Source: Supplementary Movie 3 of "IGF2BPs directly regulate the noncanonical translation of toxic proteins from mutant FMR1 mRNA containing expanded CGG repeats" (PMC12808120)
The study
The authors ask whether IGF2BP proteins affect production of the repeat protein FMRpolyG, in human cells and in C. elegans. They made worms carrying the human FMR1 5'UTR with 99 CGG repeats fused to GFP (99xCGG), and crossed them to mutants of imph-1, the worm IGF2BP orthologue.

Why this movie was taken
It is one of four movies of worm motion, one per genotype: wild type, 99xCGG, imph-1Δ, and 99xCGG; imph-1Δ. This one is imph-1Δ alone: imph-1(sy1993), with a stop-in cassette disrupting the gene and no repeat transgene. No fluorescent marker is shown; worms appear dark on a pale background, in a single panel. The movies accompany a thrashing assay in which 3-day-old adults kept at 25 °C were placed in M9 buffer, left 1 min, and their body bends counted for 1 min under a dissecting microscope. That the film shows exactly these conditions is likely but not stated. No clock or scale bar is visible; frame interval is not given.

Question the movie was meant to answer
How do worms lacking imph-1, without the repeat transgene, move?

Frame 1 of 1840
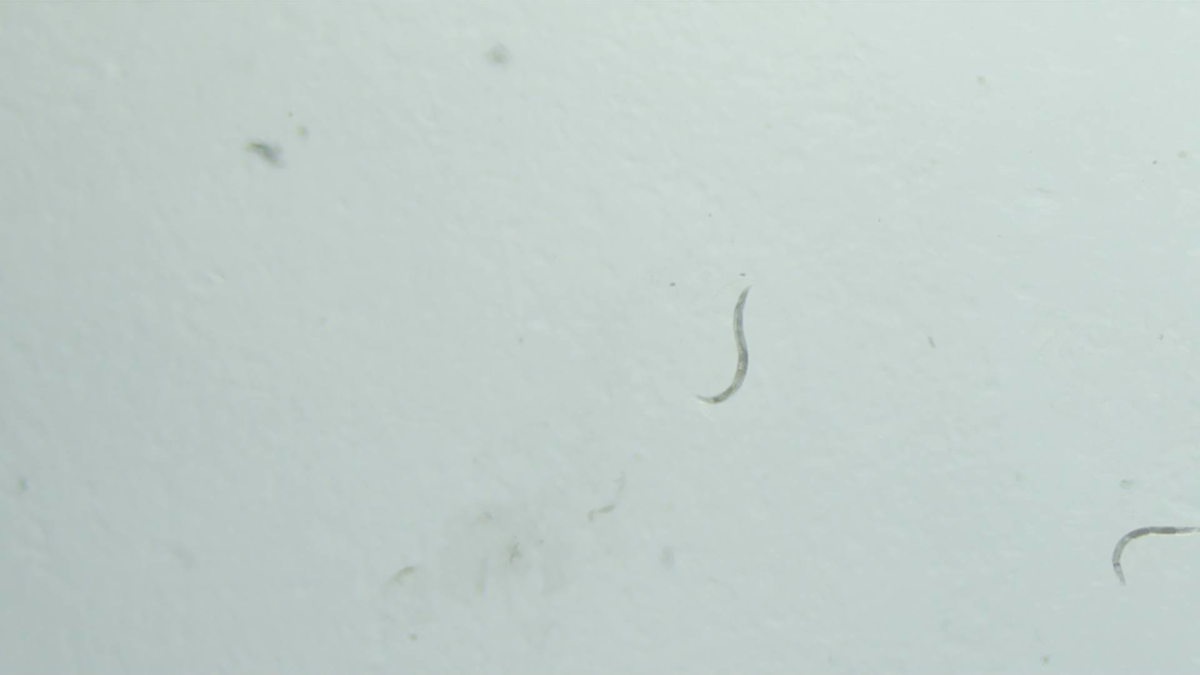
These worms lack normal imph-1, which encodes the worm counterpart of the IGF2BP RNA-binding proteins, and carry no CGG-repeat transgene, so their movement tests whether losing imph-1 alone impairs the motor system. A worm bends when cholinergic motor neurons excite body-wall muscle on one side, dorsal or ventral, while GABAergic neurons relax the opposite side. Stretch feedback along the motor circuit helps pass each bend down the body, and the pressurised body and elastic cuticle resist and shape it. In liquid, wild-type worms usually switch from short-wavelength S-shaped crawling to faster, longer C-shaped thrashing, so bend rate reports on nerves, muscle and general health together.

At this moment the central worm holds one strong bend in one half of its body and a shallow opposite curve in the other, while a second worm, cut off by the field edge, is hooked near its visible end. Both postures fit smoothly graded muscle contraction, with no kink or rigid, straight body. Unstained gut and germline tissue darken the body, but I cannot confidently tell head from tail. The pale, thin curved form nearby may be a larva or debris. One frame cannot give bend rate, or distinguish active swimming from a held posture.

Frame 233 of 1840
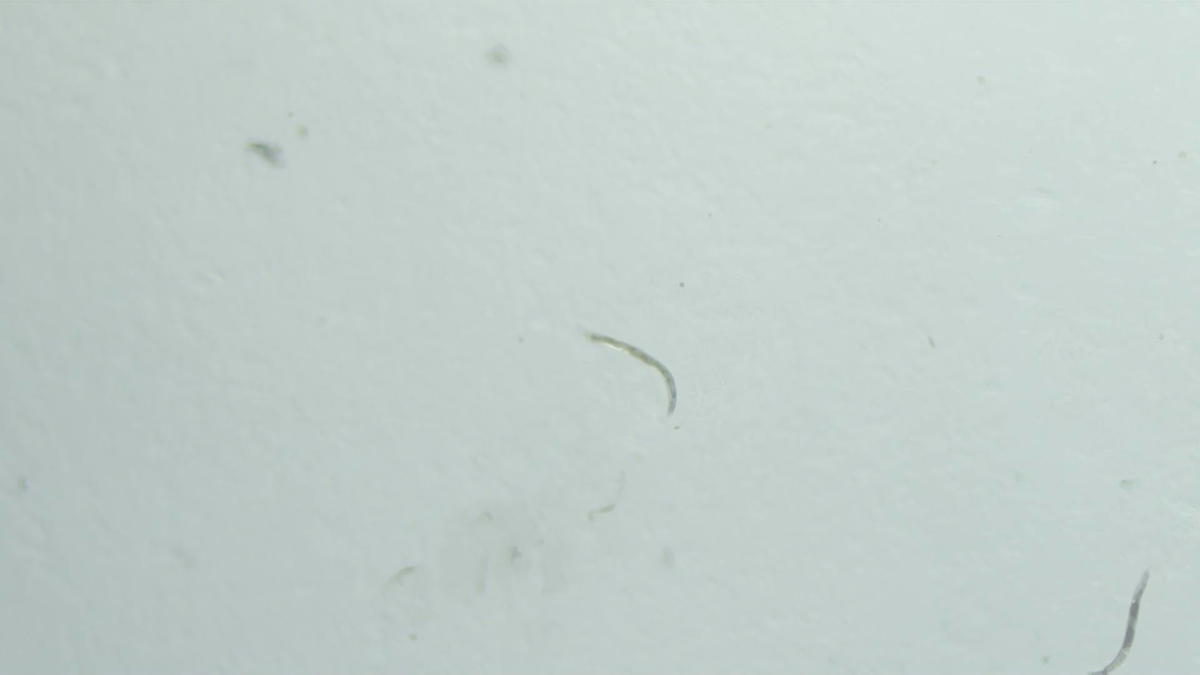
The imph-1Δ worms are actively bending, so losing imph-1 has not paralysed them, but the central worm's rhythm is slow and lopsided at first. Its mid-body reverses about 13 times, with each cycle taking roughly 31 to 44 frames. Bends toward one side last about 19 to 35 frames, while those toward the other last only about 10. Dorsal and ventral muscles therefore take turns, but one side dominates. That could be steering, settling into liquid, or a bias in the circuit; the frames cannot separate these.

The favoured bend deepens around frame 149 into a closed ring, head end almost touching rear, then opens within about 10 frames into an S. Both muscle sides can thus still yield and contract strongly. Swimming wild-type worms also sometimes curl into an O or a 6 [PMC4102393], so one brief ring is not a defect.

A speck follows one tip and marks that end; bends begin at the other end and travel toward it, as in forward swimming. The worm advances about 0.6 body length and turns its heading by just over a quarter turn. The edge worm also keeps bending. The pale curved form keeps its shape, so it is probably debris or an inactive animal.

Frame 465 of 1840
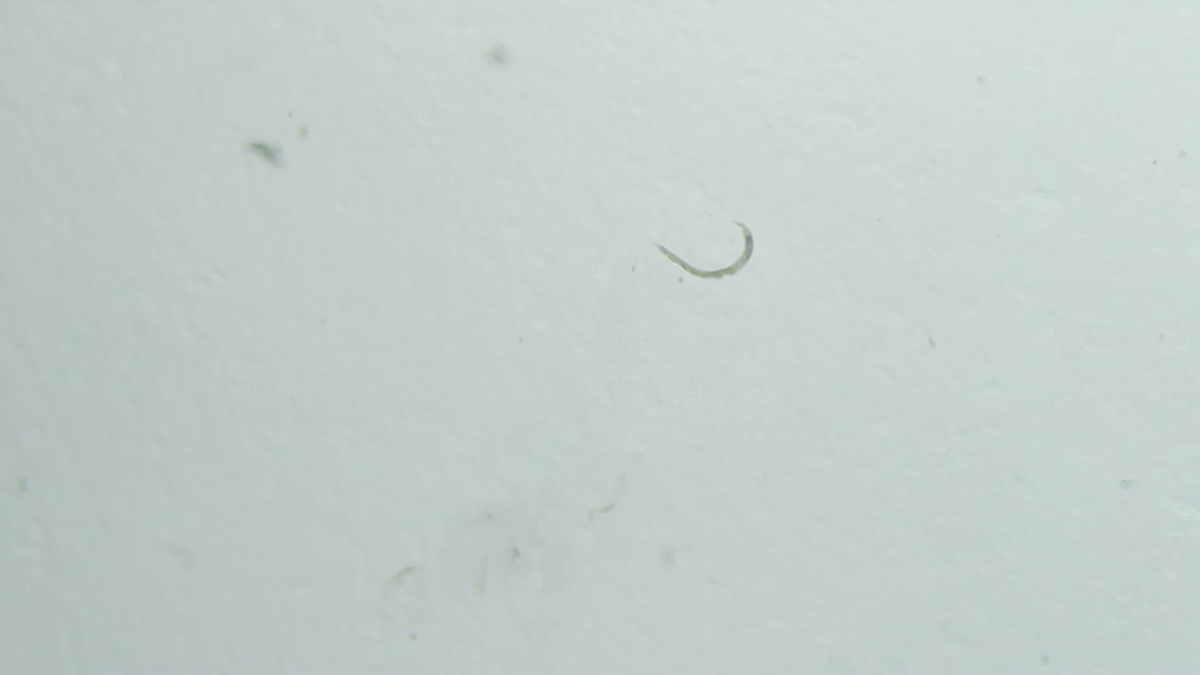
The central imph-1Δ worm is now thrashing with whole-body bends, the C-shaped pattern expected of swimming rather than crawling, and its rhythm has become faster and more even. The mid-body reverses about 18 times, roughly 27 frames per cycle, compared with more than 30 before. Each side now holds its bend for a similar time, about 13 to 14 frames, with similar depth, so neither side looks weak and the early bias has gone. Settling into swimming is a likely reason, though I cannot test it.

The worm also travels a little under one body length and turns its heading by roughly a third of a full turn. The speck still trails the rear. The leading end has a pale tip followed by a dark patch, which fits the transparent pharynx ahead of the dark gut, so it is probably the head. Every bend starts at this end, which supports forward swimming.

The edge worm keeps flexing from side to side as it leaves the field, its last visible tip still swinging, so a second animal is also active. The curved form still does not move. Without a time scale, a mild slowing cannot be excluded.

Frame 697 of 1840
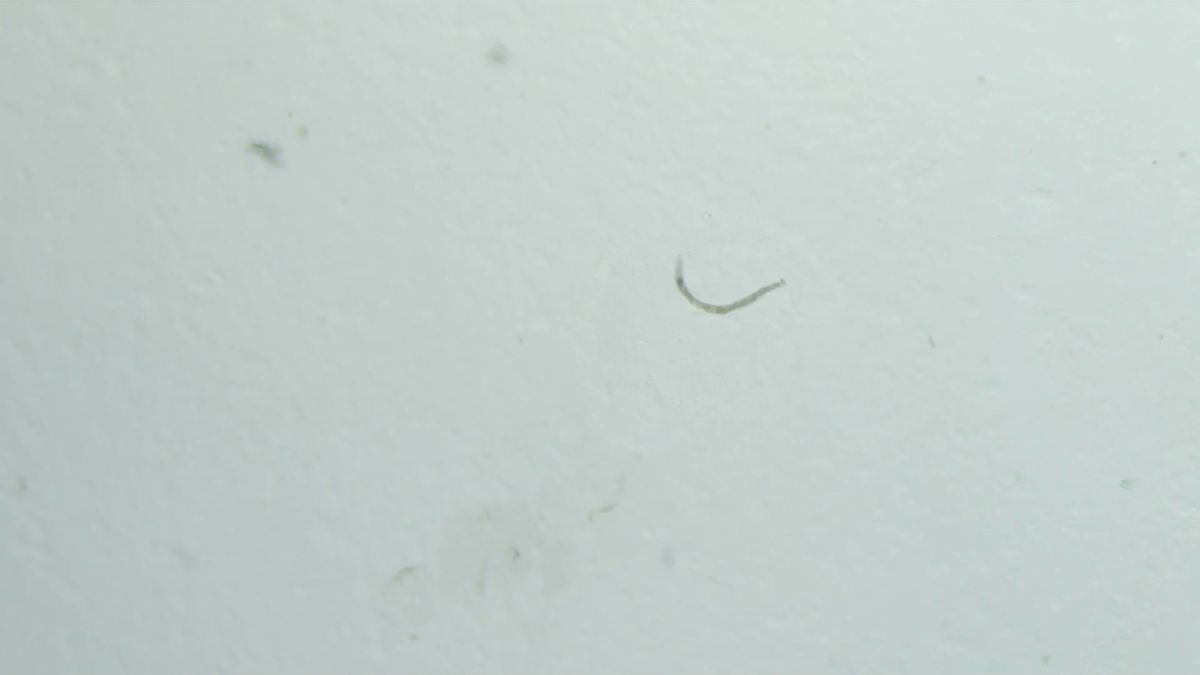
The imph-1Δ worm makes a sharp turn. After balanced alternating bends and an S, its leading end curls inward and the body winds into a closed, overlapping ring. The two ends stay close together from about frame 601 to 625, and the coil hardly moves for part of that time, so the swimming rhythm pauses for about one normal cycle. The head then slides out, the body opens into an S, and the heading ends roughly half a circle round. The speck still marks the rear, now on the opposite side, and the dark patch behind the pale tip keeps the head in view through the turn.

A ring needs strong contraction along one side while the other yields. This is the worm's second ring and it closes toward the same side as the first, which probably means one preferred turning side. In crawling wild-type worms, omega turns start with a ventral head bend attributed to the RIV and SMD motor neurons [PMC3614513]; that circuit is probably acting here, though I cannot identify the ventral side. The strokes just after the turn still favour the coil side.

Frequent coiling can signal motor defects, but wild-type swimmers can also stop and curl [PMC4102393], and swimming resumes at once, so steering remains the simpler reading.

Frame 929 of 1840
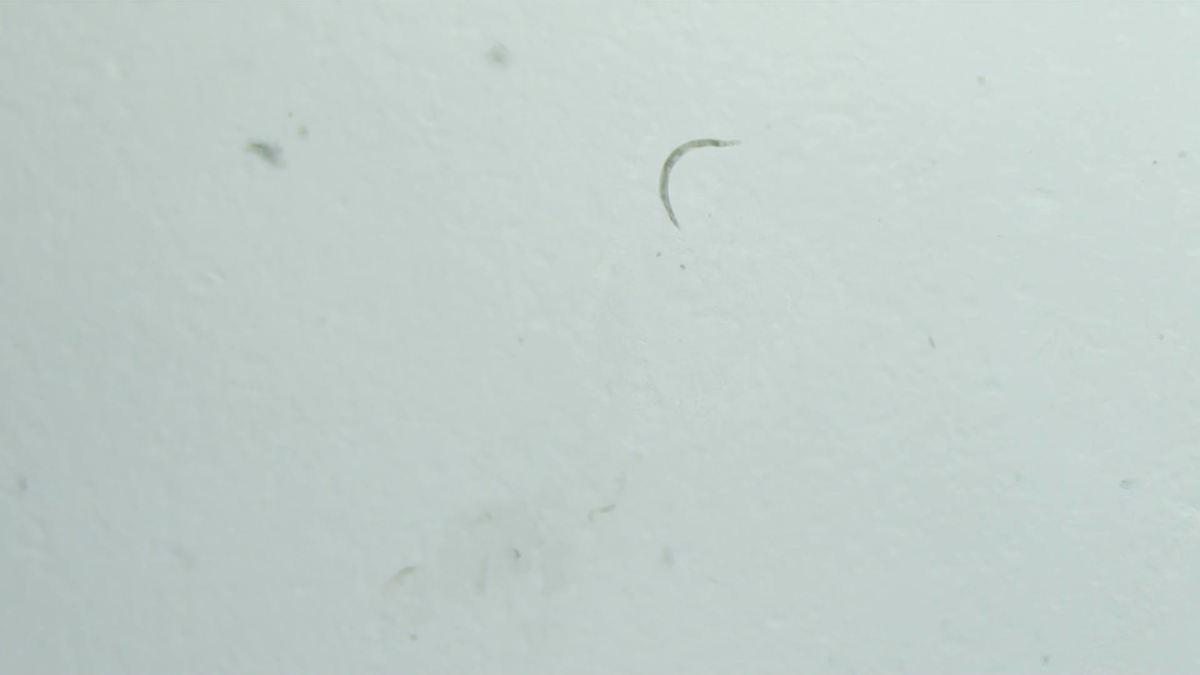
The imph-1Δ worm has come out of its turn straight back into rhythmic swimming. The mid-body reverses about 18 times, with cycles of about 24 to 29 frames, so the tight coil was a brief manoeuvre and no new coiling, paralysis or pause follows. The rhythm is regular but still slightly lopsided: bends toward the coil side last about 16 frames and those toward the other about 9. Deep Cs form on both sides, so this looks like timing or steering rather than weakness.

The worm moves just under one body length while its heading swings by somewhat more than a quarter turn, as a persistent one-sided bias could produce. In the S-shape, the leading half has bent one way while the rear keeps a shallow opposite curve. A bend passing from front to rear explains this and pushes the worm forward.

Two specks now lie close together behind the worm. One is fixed debris that the worm has passed; the other is the speck that follows the rear, so it remains a usable marker of that end. The end that led before the turn still leads after it, and the pale tip with a dark patch behind it fits pharynx and anterior gut, so forward, head-first swimming is likely.

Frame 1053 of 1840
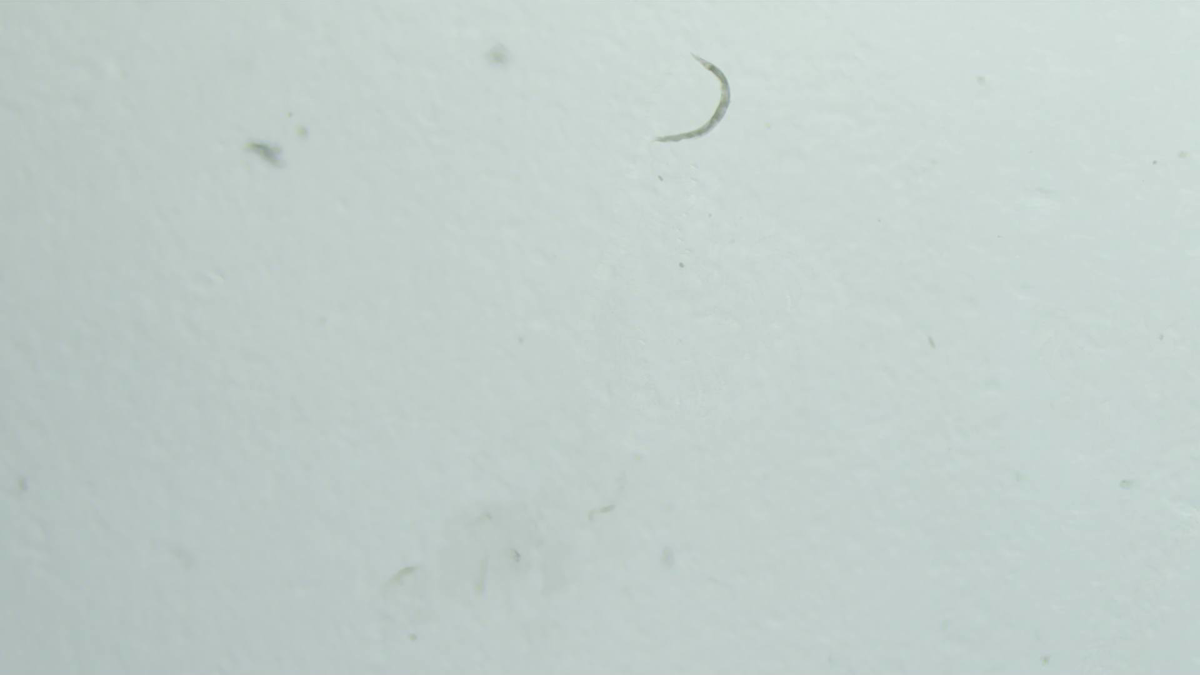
The imph-1Δ worm keeps swimming steadily, and its bends start at the leading end and pass back. In one posture the leading tip has already hooked the opposite way while the trailing half still holds a deep C, because the next bend has begun there. Bends passing rearward push water back, and the worm advances roughly half a body length on a nearly constant heading.

The mid-body reverses about nine times with no pause, each cycle taking about 26 to 30 frames. Two successive views that share the same C side simply catch similar phases of different strokes, the trailing half straighter in the second. The bends toward the two sides now last nearly the same time, about 15 and 12 frames, which fits the straighter path. Both dorsal and ventral muscles therefore keep contributing, and the relay down the body lags by roughly 8 frames from front to rear, about a third of a cycle.

One speck keeps following the worm, probably tethered or drawn along in its wake, while the other stays fixed as the worm moves away. Waves that start in front while the worm advances make forward swimming the likely reading.

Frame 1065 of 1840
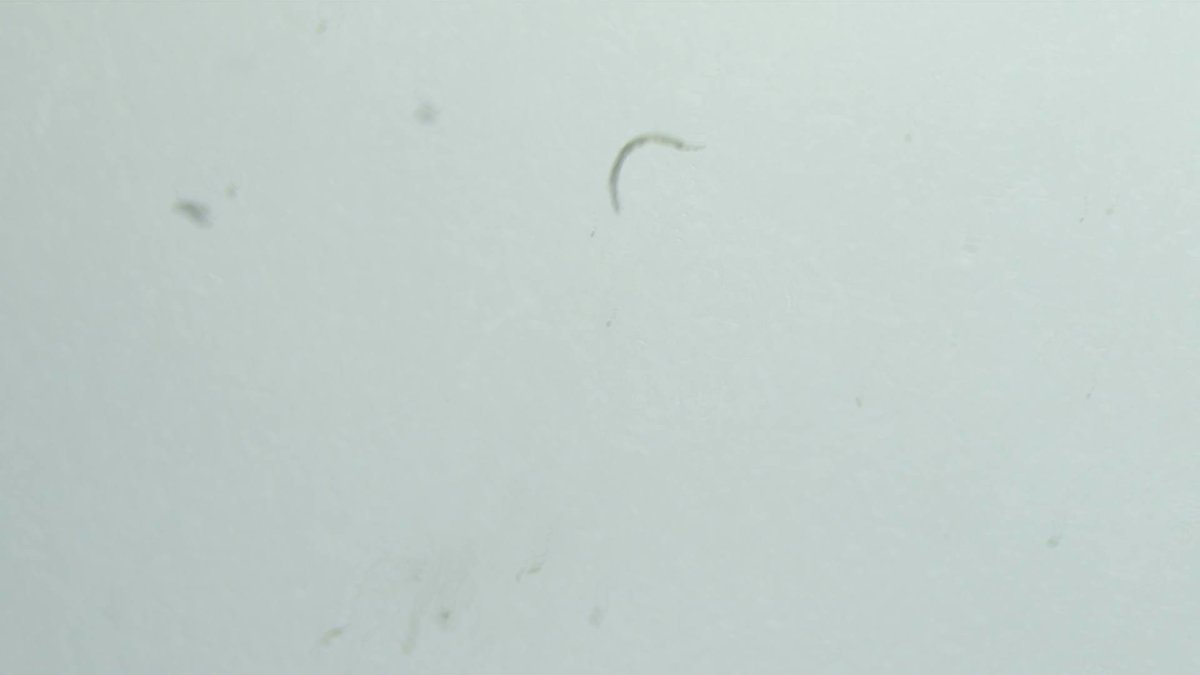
The imph-1Δ worm carries out a single half-stroke here, close enough in time to follow how the bend forms. The leading half lets go of its old curve first while the other half still holds it. That half then bends the opposite way with only a trace of the old bend left at the far end, and finally the whole body makes an opposite C. The wave therefore starts at the leading end, supporting the earlier reading, and the relay of excitation and relaxation along the body appears intact.

This half-stroke takes about 12 frames. With the opposite half usually a little longer, a full cycle takes roughly 27 frames, though without a frame rate this cannot show normal speed.

The whole field shifted, and relative to debris the worm makes little net progress, as expected from half a stroke. Both specks stayed nearly put, so the interval is too short to test a tether. The leading tip looks thin and pale, so a tail cannot be excluded by shape alone, but tail-initiated waves are rare in wild-type swimmers [PMC4102393] and the dark patch behind this tip fits anterior gut, so it is probably the head. Its late flattening could be the next bend starting or passive drag.

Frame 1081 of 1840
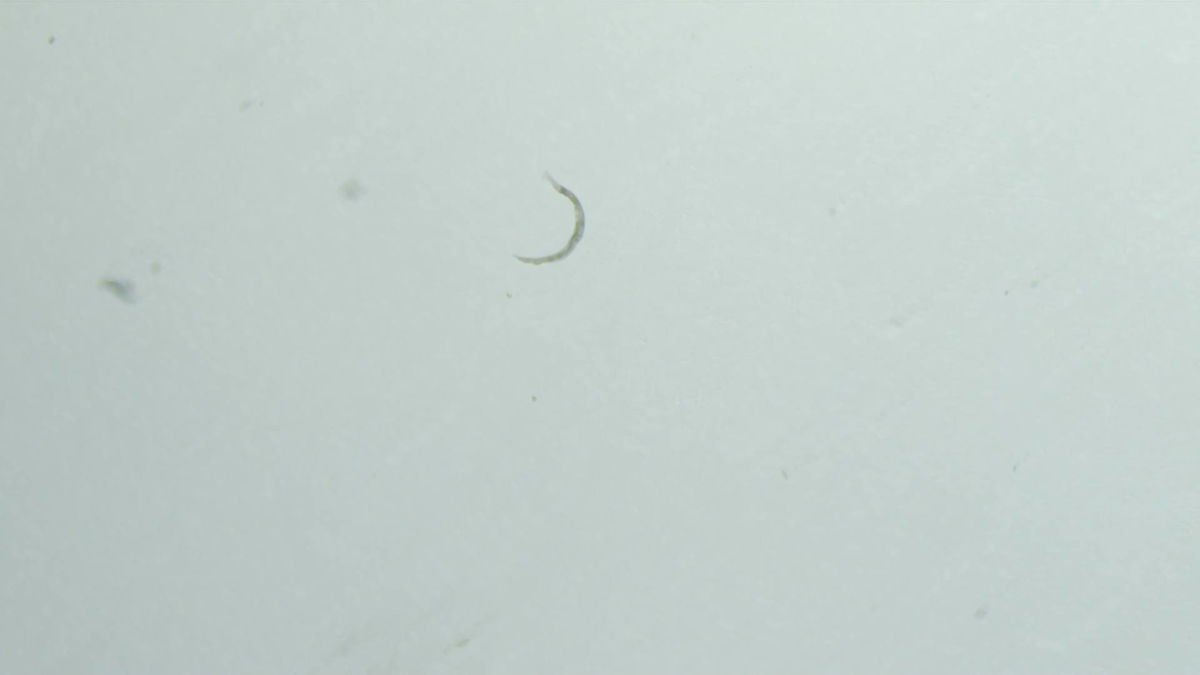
The imph-1Δ worm makes the return half-stroke, and the bend again starts at the leading end. Within about four frames the deep C gives way to a nearly straight, shallow S, with the leading half starting to curve the opposite way while the far half keeps a trace of the old bend. The new bend then deepens into a hook and reaches the far end by the last view, making a mirror-image C. Both muscle sides therefore relay a bend smoothly along the body, which argues against an obvious dorsal or ventral weakness.

The flattened tip seen at the end of the previous stroke came just before this reversal, so it was probably the next bend starting. It has reappeared now, though drag may contribute.

Together the two half-strokes took about 28 frames, close to my earlier estimate. The worm gains little ground relative to debris, as expected from one short stroke, while the nearer speck shifts slightly toward it, probably pulled by flow or a tether. A dark patch lies just behind the pale leading tip, where anterior gut would follow the pharynx, so the leading end is probably the head.

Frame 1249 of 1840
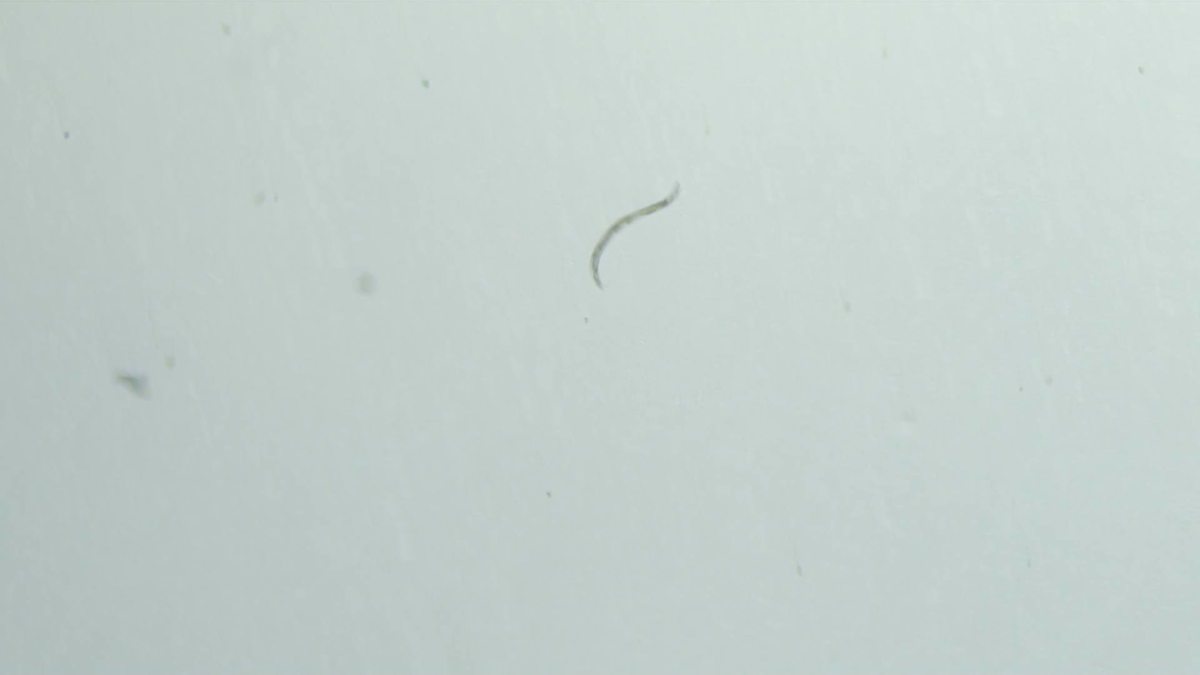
The imph-1Δ worm swims steadily with the same end leading, and its rhythm quickens partway through. The first cycles take about 29 to 30 frames; from about frame 1143 they shorten to 23 or 24 and stay there. The mid-body keeps reversing throughout, so the four similar C postures catch nearly the same phase of successive strokes rather than a held contraction. A faster rhythm with both sides still bending deeply argues against fatigue so far; why it changed cannot be told from the frames, though swimming rhythm in wild-type worms also drifts within half a minute [PMC4102393].

The worm gains about two-thirds of a body length relative to stationary debris on an almost constant heading. Rearward waves on alternating sides give this thrust, and their balance keeps the path fairly straight.

The near speck follows the worm at a roughly constant gap while the other stays fixed, which favours a tether or wake. The same end has led over several intervals, with every bend starting there and a pale tip ahead of a dark patch. Together these make it probably the head, and the swimming forward.

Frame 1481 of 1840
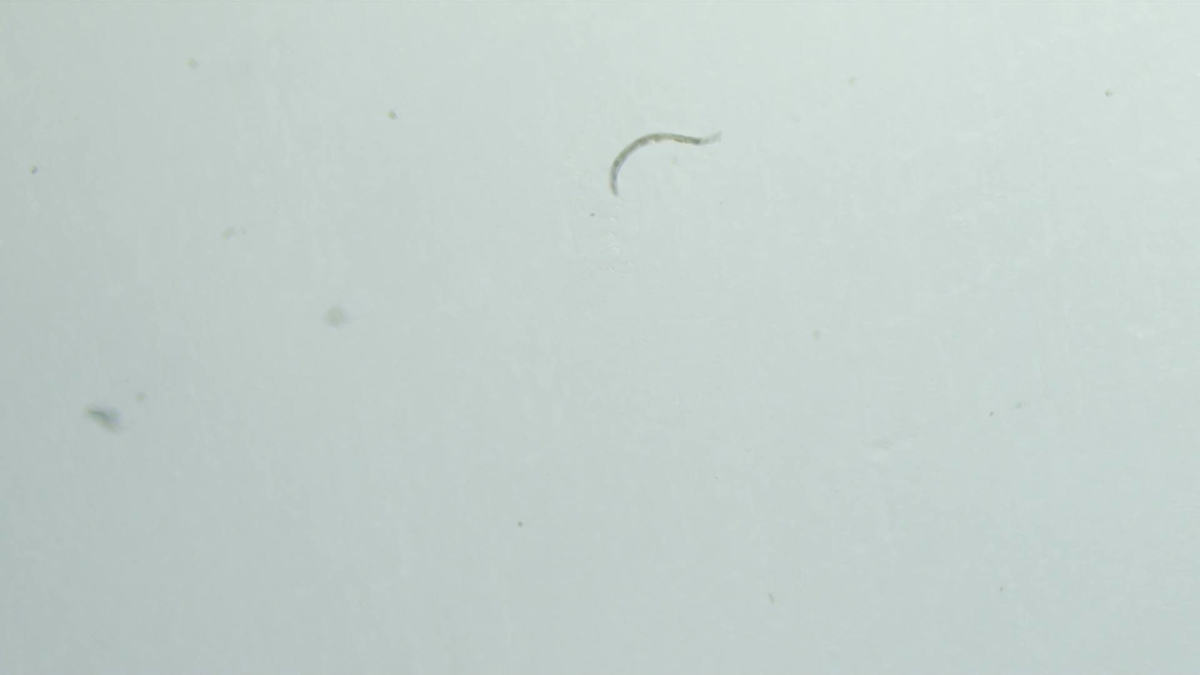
The imph-1Δ worm keeps swimming three-quarters of the way through the movie, with no sign of stalling or weakening. Its mid-body reverses about 18 times and successive deep Cs are near mirror images, so both sides still contract strongly. At the end the body holds a C while the leading tip already curves the opposite way, because the next bend starts at the front, as before.

The cycle is steady at about 23 to 27 frames except for one stroke near frames 1436 to 1470, which takes about 34. During it the body makes an unusually deep C, toward the same side as the earlier rings, and holds that bend about 20 frames at mid-body instead of about 14. The leading end then reverses and normal strokes resume. This resembles an incomplete turn or a moment of steering: the same muscles contract longer, but the coil does not close. A single prolonged bend does not amount to an irregular rhythm.

The worm advances just under a body length relative to fixed debris, same end leading. The speck follows the rear at a similar gap, favouring a tether over wake. Such sustained travel, with waves always starting in front, supports forward swimming.

